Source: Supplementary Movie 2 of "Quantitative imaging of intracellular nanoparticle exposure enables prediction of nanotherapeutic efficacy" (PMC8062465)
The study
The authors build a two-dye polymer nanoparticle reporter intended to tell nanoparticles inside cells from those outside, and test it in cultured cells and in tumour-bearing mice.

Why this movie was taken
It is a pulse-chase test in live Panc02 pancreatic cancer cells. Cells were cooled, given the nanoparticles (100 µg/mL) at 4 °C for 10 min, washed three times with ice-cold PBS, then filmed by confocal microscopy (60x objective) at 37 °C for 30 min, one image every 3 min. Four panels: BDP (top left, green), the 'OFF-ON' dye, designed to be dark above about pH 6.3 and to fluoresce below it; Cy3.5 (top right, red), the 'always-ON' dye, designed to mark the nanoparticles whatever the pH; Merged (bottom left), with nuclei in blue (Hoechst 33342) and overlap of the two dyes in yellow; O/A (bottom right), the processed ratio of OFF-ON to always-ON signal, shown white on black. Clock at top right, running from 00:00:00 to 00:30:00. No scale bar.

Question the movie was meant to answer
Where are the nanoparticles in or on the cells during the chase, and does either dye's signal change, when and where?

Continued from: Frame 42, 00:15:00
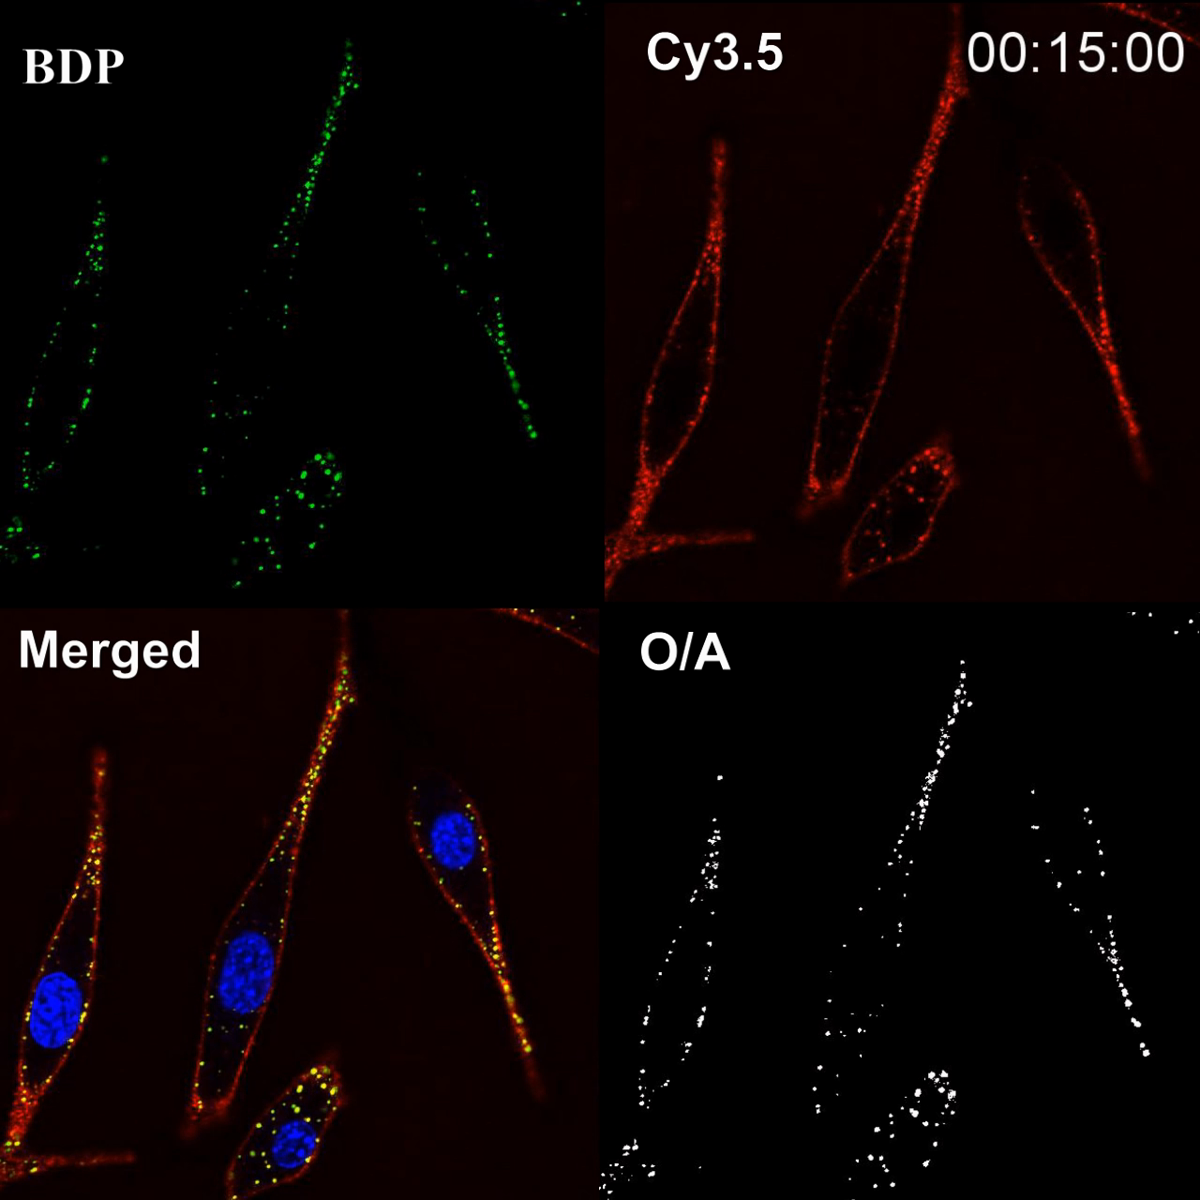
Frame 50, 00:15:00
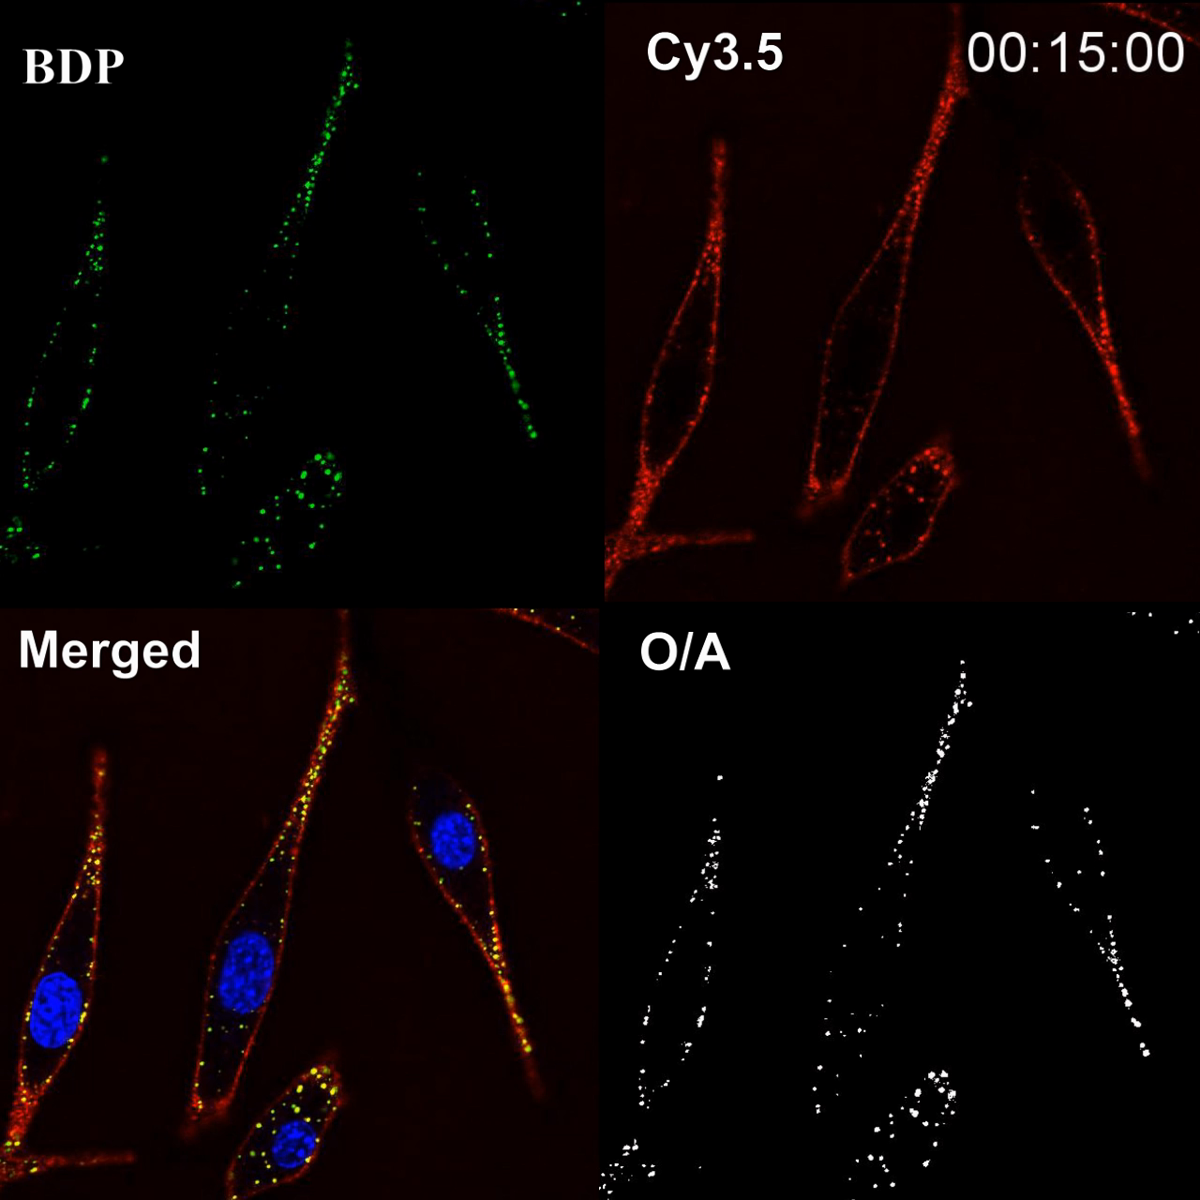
The cells have not advanced in biological time: the clock still reads 00:15:00 and this is the same exposure, so the unchanged puncta do not mean that transport or endosome fusion has stopped.

This midpoint does argue that BDP is responding to where particles are, rather than to warming itself. Particles on the rim and in the endosomes have been at 37 °C for the same 15 minutes, yet long stretches of Cy3.5-positive rim around the largest and smallest cells, and most of the horizontal process, stay BDP-dark. If heat or slow particle breakdown switched the dye on, the rims should have brightened too. Acidification inside vesicles remains the simplest explanation.

The persistent rim probably reflects slow uptake of a large surface load. Recycling endosomes could also return some particles to the surface, where near-neutral medium should silence BDP again, but these images cannot distinguish returned particles from those never taken in.

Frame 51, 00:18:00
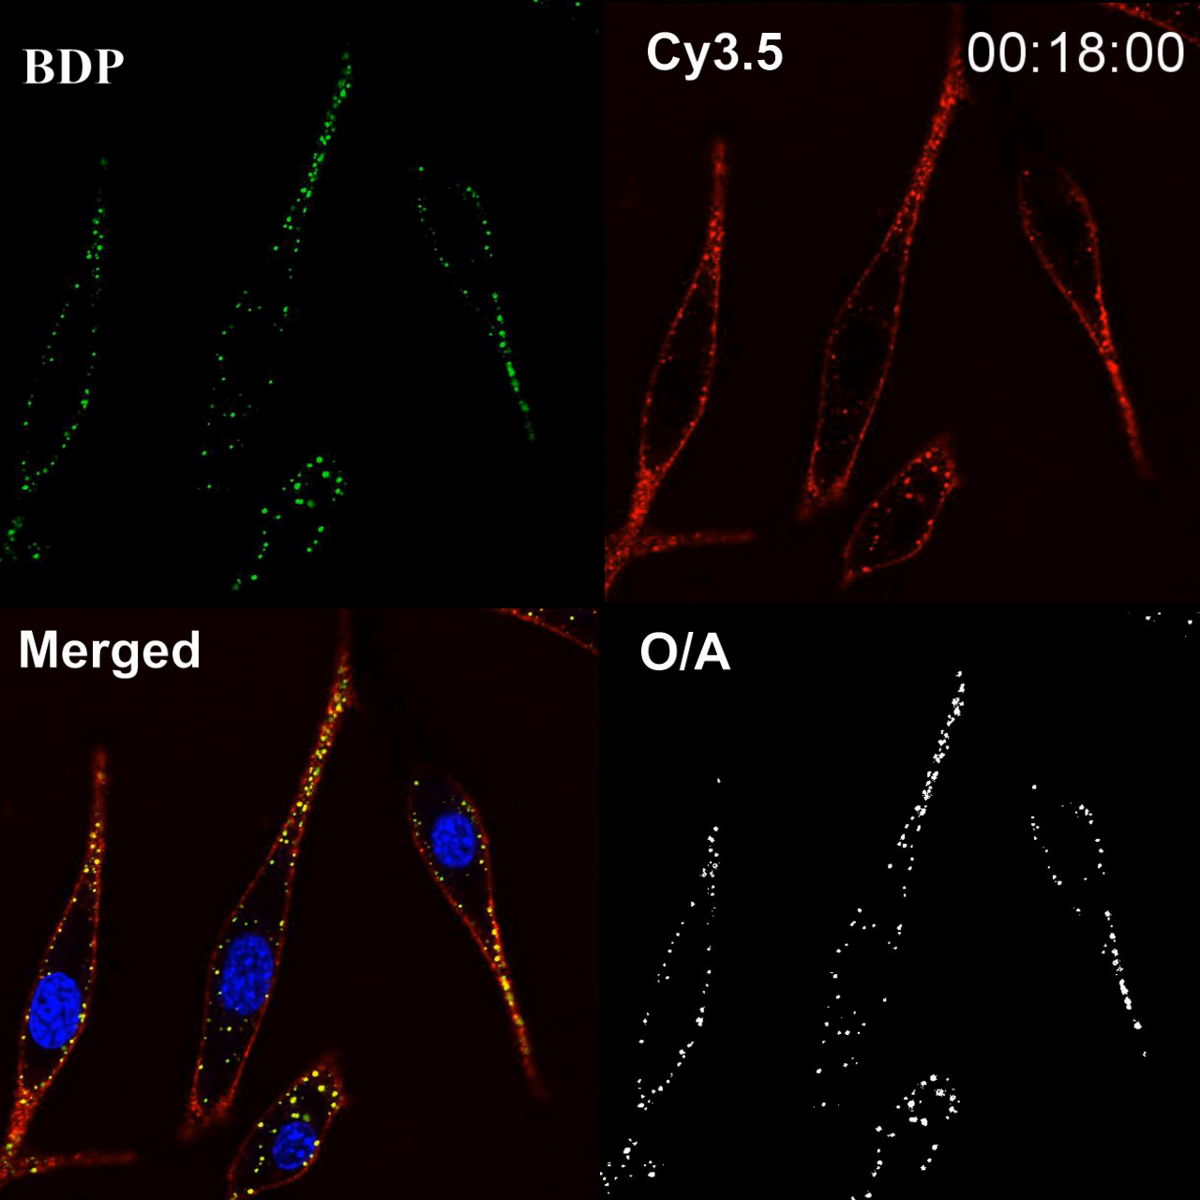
The largest cell now has acidic cargo on both sides of its nucleus. New BDP puncta, matched in O/A, form a loose arc on the side facing its long process, which was sparse at 15 minutes, while the group on the blunt-end side remains. Vesicles may have travelled in from the heavily loaded process or formed from nearby membrane; a small focus shift could also reveal some.

The single-tailed cell has gained small, dim puncta along both flanks and around the end opposite its tail, mostly near the rim, which would fit recent local uptake. Its outermost tail punctum has faded, perhaps through inward transport or loss of focus.

The smallest cell keeps its large double-labelled endosomes at the end away from the nucleus, and several others flank the nucleus, but no single perinuclear cluster has formed. Cy3.5 rims persist, and the horizontal process remains mostly BDP-dark, so uptake is still incomplete and uneven.

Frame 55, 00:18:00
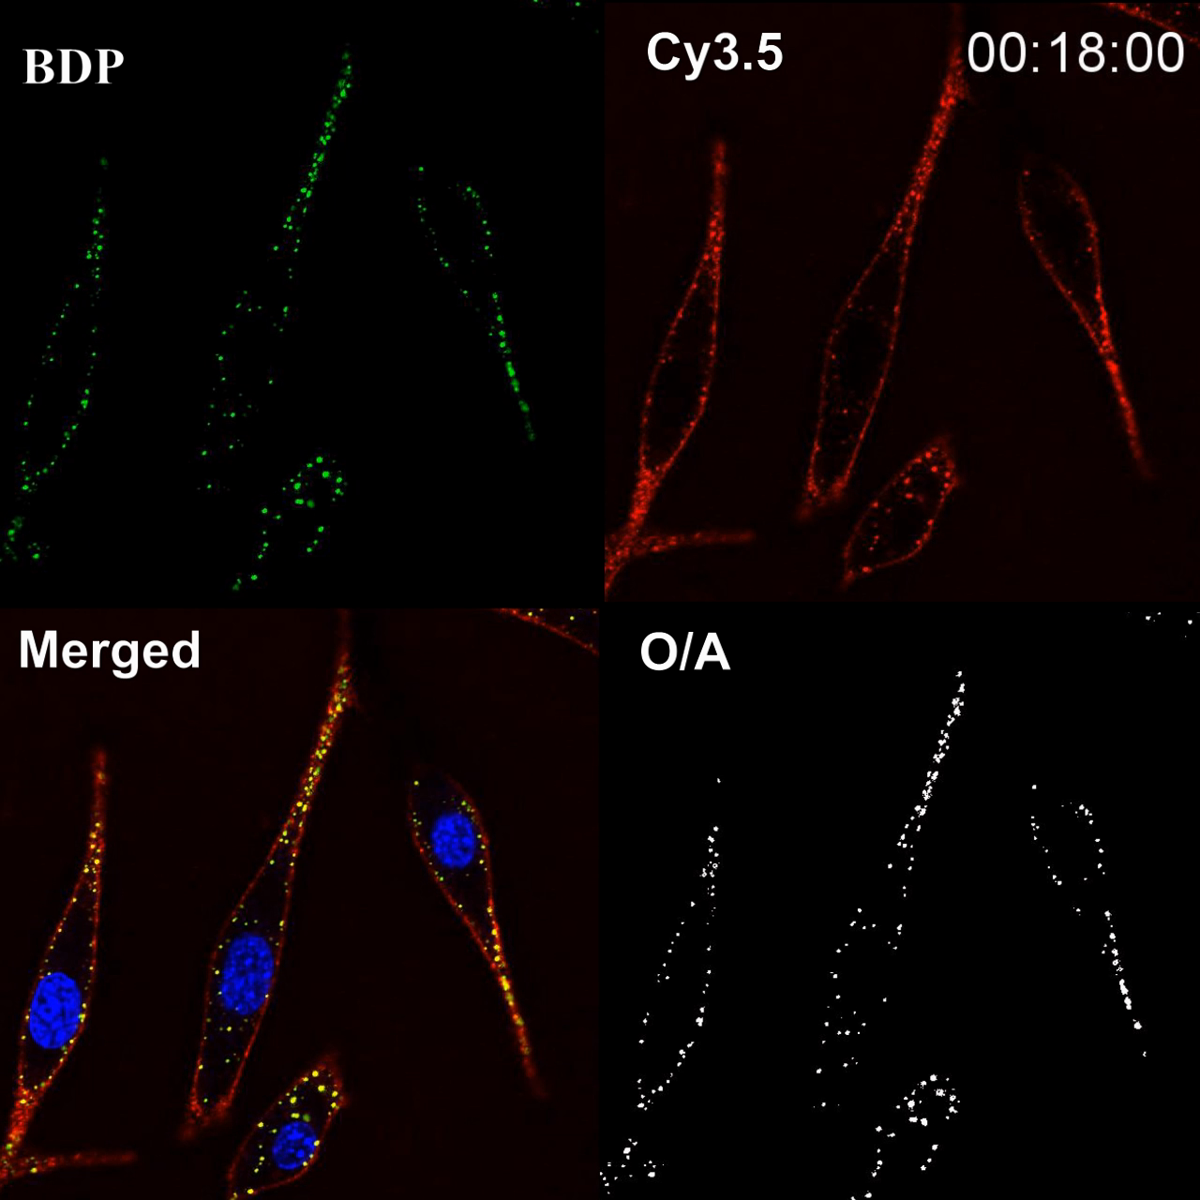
The cells have not advanced in biological time: the clock still reads 00:18:00 and this is the same exposure, so the unchanged puncta do not mean that uptake, transport or acidification has paused.

This time point does show that acidic vesicles differ in their balance of the two dyes. In the merge, many small vesicles near the largest cell's nucleus show BDP with comparatively little Cy3.5, whereas the smallest cell's big endosomes are strong in both. Greater acidity is a weak explanation: in a similarly built dual-dye nanoparticle the pH transition is confined to about 0.3 pH unit (PMC4600749), so once particles are switched on, further acidification should add little BDP. More of the particles in the small vesicles may be switched on, while the big endosomes may mix switched-on and newly arrived, still-dark particles. Display scaling, or movement between exposures of the two dyes, could also shift the balance, and O/A does not resolve it because its spots look almost uniformly white. The dye balance alone therefore cannot rank the two groups along the endocytic pathway.

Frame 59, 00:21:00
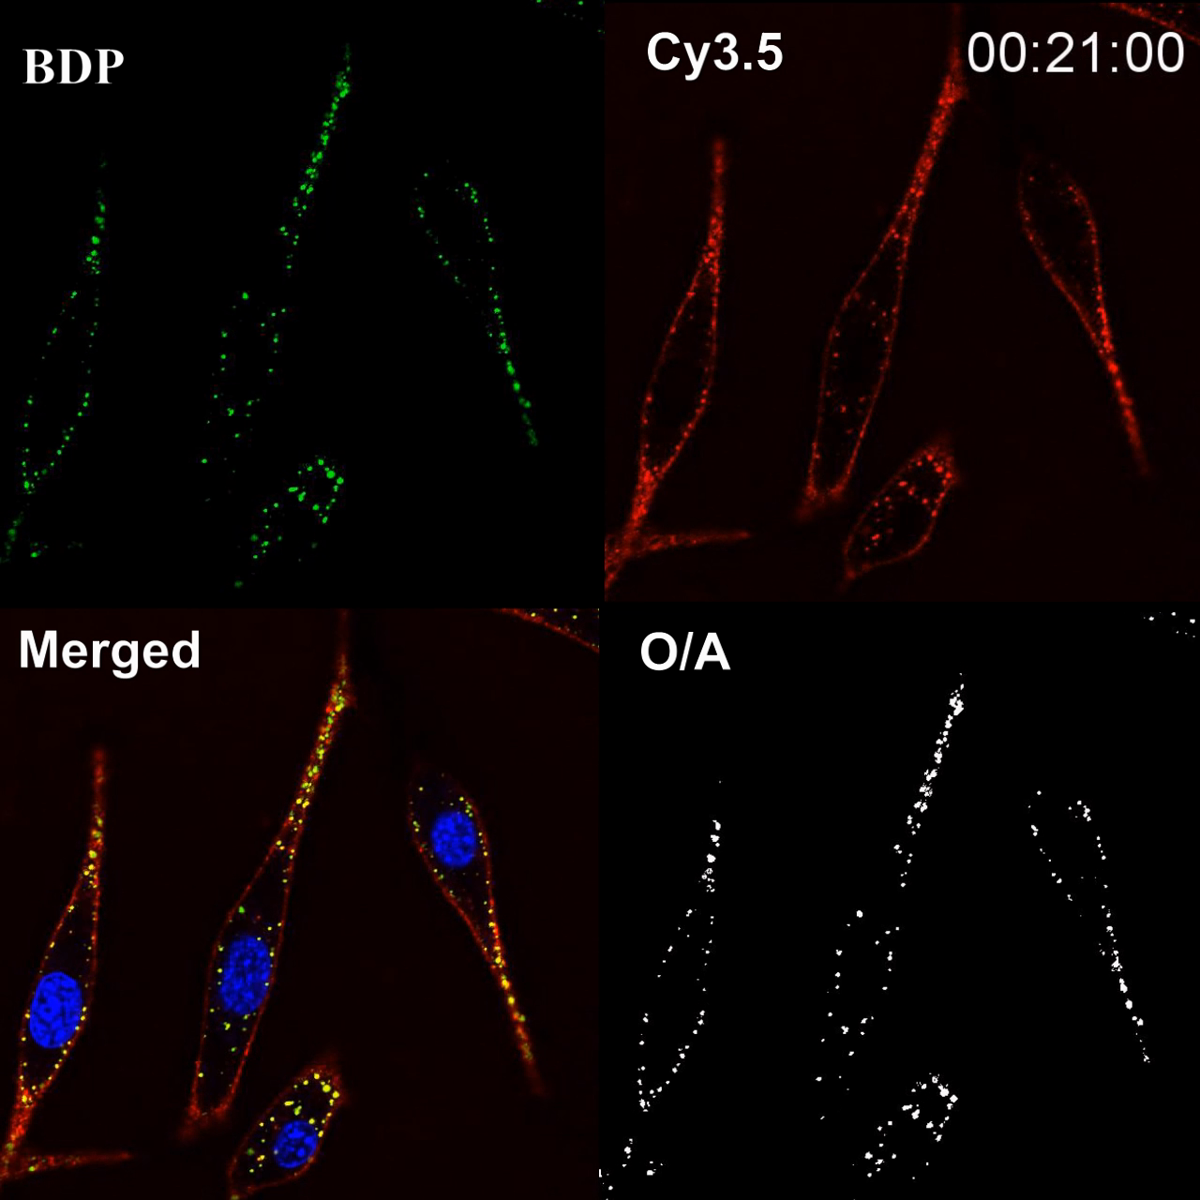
Endosomes in several places are becoming fewer and larger, which fits particle-filled vesicles fusing as the chase goes on. In the largest cell, the loose arc of small BDP spots on the process side of the nucleus has mostly gone, leaving one prominent spot there, while spots beyond the blunt-end side of the nucleus look larger. The arc may have merged or left the optical section, so it was weaker evidence for lasting inward delivery than my 18-minute note implied. Acidic cargo also forms bigger clumps near the outer end of that cell's long process, so vesicles there are maturing locally or accumulating rather than simply emptying toward the nucleus.

The smallest cell's largest endosomes have grown again and hold more Cy3.5 as well as BDP, which favours pooling of cargo there. The puncta on the far side of its nucleus from this main group are neither clearly more numerous nor larger, and those along the adjacent nuclear flank have nearly gone, so its acidic cargo is not closing around the nucleus. Rims remain Cy3.5-positive, and the horizontal process has only a few weak BDP spots beyond its base.

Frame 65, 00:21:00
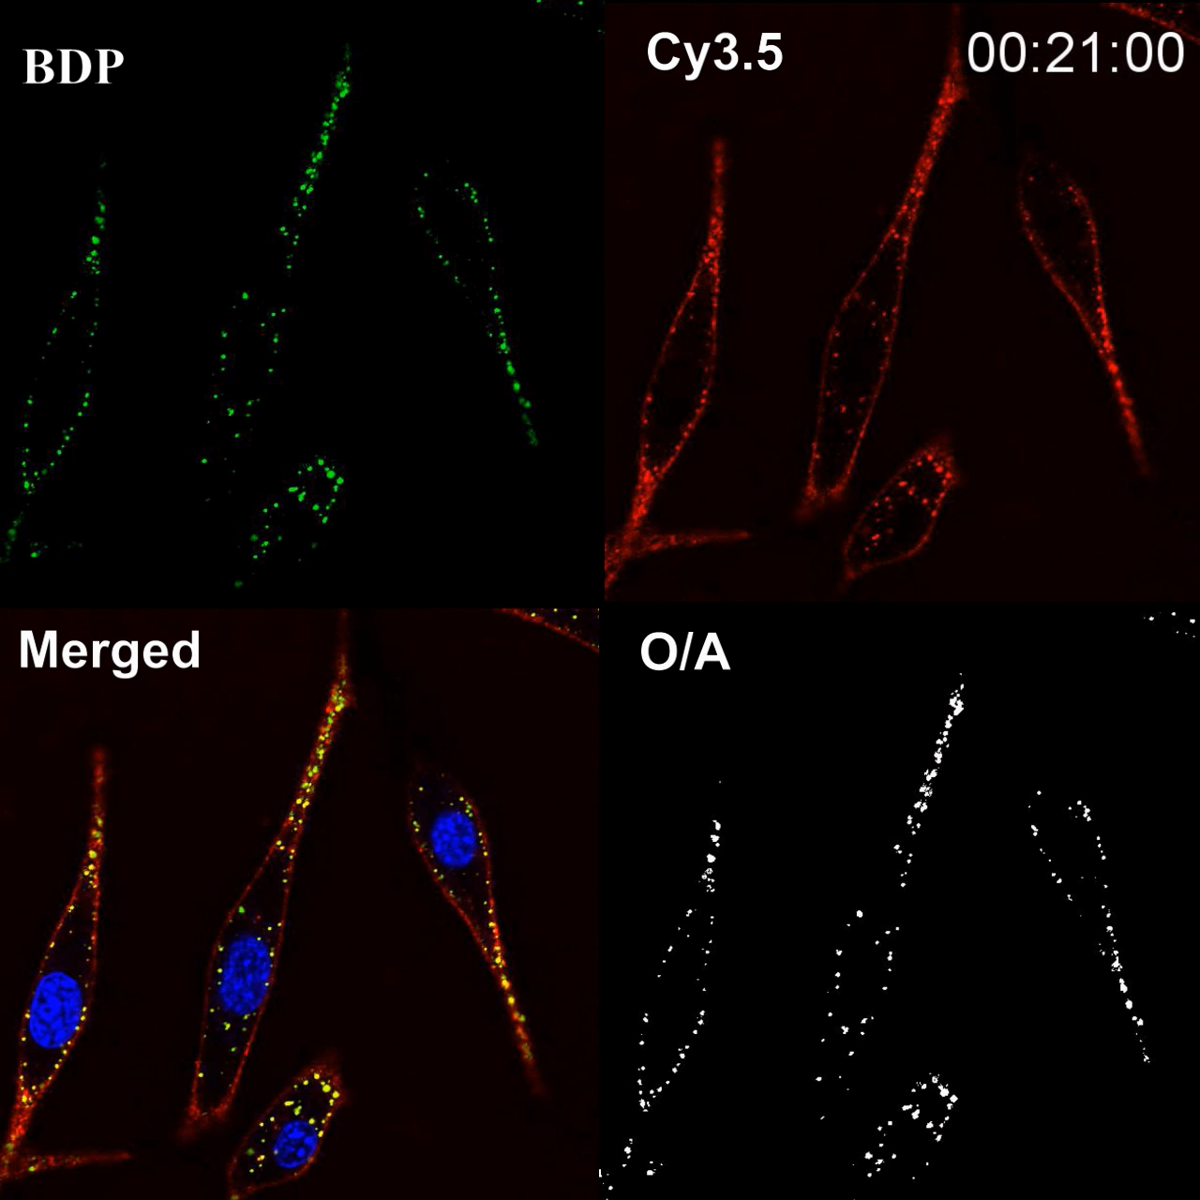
The cells have not advanced in biological time: the clock still reads 00:21:00 and this is the same exposure, so the unchanged puncta do not mean that transport, fusion or acidification has paused.

This time point does narrow my previous reading that vesicles are fusing. Fusion should pool particles, so a merged endosome should gain Cy3.5 as well as BDP. The smallest cell's large endosomes fit this, being strong in both dyes. In the largest cell, however, the prominent spot on the process side of the nucleus and several beyond its blunt-end side are BDP-rich with comparatively little Cy3.5, so fusion is less well supported there. A larger share of the particles in those vesicles may have crossed the switching pH, which would brighten BDP without adding cargo, though movement between the two dyes' exposures could also separate the signals. Deepening acidity in particles already switched on is a less likely cause if the switch is as sharp as intended. Endosomes may therefore look larger for different reasons in these two cells.

